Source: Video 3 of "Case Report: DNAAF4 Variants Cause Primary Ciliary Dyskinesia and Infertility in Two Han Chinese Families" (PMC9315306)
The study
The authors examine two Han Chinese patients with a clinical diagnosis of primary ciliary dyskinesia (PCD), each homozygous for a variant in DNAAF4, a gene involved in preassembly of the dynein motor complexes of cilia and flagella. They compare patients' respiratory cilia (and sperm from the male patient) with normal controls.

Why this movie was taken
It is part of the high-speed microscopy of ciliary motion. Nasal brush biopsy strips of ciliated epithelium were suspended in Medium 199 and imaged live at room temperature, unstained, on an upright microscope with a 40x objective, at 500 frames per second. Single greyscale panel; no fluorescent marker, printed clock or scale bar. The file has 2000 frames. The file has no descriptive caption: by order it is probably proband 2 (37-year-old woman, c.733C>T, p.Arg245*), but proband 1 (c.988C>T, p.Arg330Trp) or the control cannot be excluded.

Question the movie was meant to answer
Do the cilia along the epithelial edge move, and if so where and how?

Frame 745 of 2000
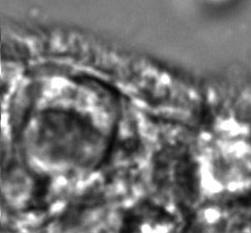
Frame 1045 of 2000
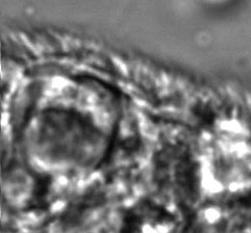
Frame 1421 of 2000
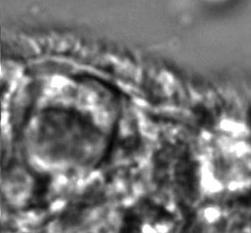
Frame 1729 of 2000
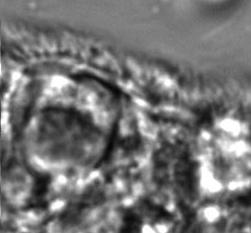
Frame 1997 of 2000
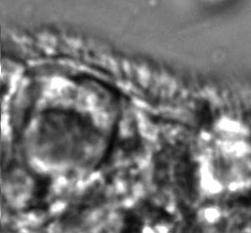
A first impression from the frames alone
Both drifting strands turn the same way, in the sense expected if flow is fastest beside the cilia. Seen: the first strand slopes roughly with the edge at frames 1141-1198, has the opposite slope by 1255-1312, and is flatter by 1421. The second is nearly upright near 1597 and tilts the same way by 1654-1711, then changes little. In both, the end nearer the cilia advances in the transport direction ahead of the outer end. Established knowledge: a rod in shear turns so that the end in faster flow leads. A background current over a no-slip surface would be slowest at the surface and turn a rod the other way. Inference: the turning is independent evidence that the cilia drive the flow, and weakens the background-current alternative left open in the notes. The slower turning of the second strand fits weaker shear farther out.

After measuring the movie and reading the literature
Two of three rods turn cilia-end first
Two thin rods drifting past beating nasal cilia turn with the cilia-side end leading, but a third rod in the same movie turns the other way for a while, so turning alone does not show what drives the flow.

The finding holds for the two rods it names but not for all rods in the movie. A third, darker rod, which the first reader did not list, turns the opposite way from 18 to about 57 degrees between frames 545 and 1021 (slope over 545-921 +0.53 degrees per distinct frame, 95% interval 0.37 to 0.68). By eye it later turns back. So 2 of 3 measurable rods turn with the cilia-side end leading. Whether cilia cause the turning is untested: no movie shows the same rods with the cilia stopped, and the other two movies have no clear drifting tracers.

What is seen: cilia beat along the fringe and the medium carries beads and rods to the upper left. Strand 1 turns from a beat-averaged 121 to 42 degrees (slope -1.13 per frame, interval -1.42 to -0.84), strand 2 from 68 to 21 (slope -0.42, interval -0.59 to -0.27). Tracks from other seeds agree (97% of 73 frames; 94 of 95).

The two are unequal evidence. Strand 1 swings at the fringe's beat frequency, jumps in one stroke, pauses, and has its lower end at the tips in 42 of 85 frames. Contact with cilia probably contributes. Strand 2 is clear of the tips in 100 of 100 frames and is the cleaner case.

Speeds support faster flow near the tips: 1.18 pixels per frame for strand 1 at 18 pixels, 0.51 and 0.23 for beads at 26 and 54. The bead difference alone excludes zero (0.11 to 0.42). The implied bead shear, 0.010 per frame, has the right sign, but strand 2's early turning needs 0.025, too much for its distance. A far-left bead hardly moves. Depth is unknown throughout.

The claim that strand 2 turned slowly because it was farther out fails: it first turned as fast as strand 1, then slowed at the same distance. The claim that turning is independent evidence against a background current is weakened by the third rod; the speed gradient is the better argument, from three tracers in one field.

This movie is most likely the normal control, where cilia-driven flow is expected. None of the paper's three figures shows motion or flow. Faster flow at the ciliated edge was already measured with 195 beads in brushed nasal cells (PMC5510807). What is left as new is small: a few unlabelled rods turning beside human cilia, in both senses.

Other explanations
1) Cilia drag the low end of strand 1. For: 42 of 85 frames at the tips, swing at beat frequency, one-stroke jump, plateau. Does not apply to strand 2 (0 of 100). About 60% as a substantial contributor.
2) Background current over a passive no-slip edge. For: the third rod turns in the sense this predicts. Against: 3 of 3 tracers measured together are ordered fastest nearest the tips, and strands 1 and 2 turn the other way. About 7%. An added weak current is not excluded.
3) Unsteady, depth-dependent or local vortex flow, or out-of-plane turning, so in-plane angle goes either way. For: the third rod reverses, by eye. Against: strands 1 and 2 each keep one net sense. About 30% as the main cause of the turning seen.
4) The dark body at upper right holds back the outer end of strand 2. For: it lies beside it in middle frames. Against: turning is fastest early, and the rod passes. About 15%.
5) Swing sampled at different beat phases. Against: intervals exclude zero. Below 5% for net turns; partly true of the 1198/1255 comparison.
6) Wrong linking of strands: reverse tracks agree; about 8%.
7) Self-moving or actively bending rods: strand 1 bends, but swings at the fringe frequency; about 5%.

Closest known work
Nearest opened: PMC5510807 (passages). Human nasal brushings in medium, microbeads, high-speed video; 195 beads, fastest nearest the edge, essentially parabolic profile. Same preparation and gradient; here there are rods, few tracers and no scale.
PMC5510810 (opened, passages): companion model, cilia as a moving wall, oscillating part only very close to the edge; fits the larger swing of strand 1.
PMC10661087 (opened, passages): model of mucus strands turning by sticking to goblet cells, mm scale; different cause.
PMC5869621 (not opened, abstract): rods in shear near a wall.
Left as new: only unlabelled rods seen turning beside human cilia, in both senses; no physical law or ciliary property is new.

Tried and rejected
Coarse line search hit its box edges; first bead trackers jumped; bead 2 locks onto fringe after about 1509, so only 1353-1461 is used. Strand 1 fits after 1469, strand 2 before 1601 and third-rod fits outside about 485-1109 are discarded: high scores there come from locking onto the fringe. A first coarse search for the third rod scored near noise and was replaced by short-averaged local tracking. Another dark line appears at about 1781-1989 but was not tracked or counted. Overlay in a check crashed and was redone in a check. No physical units: no scale bar. Searches for rods turning in cilia-driven flow gave no direct match.

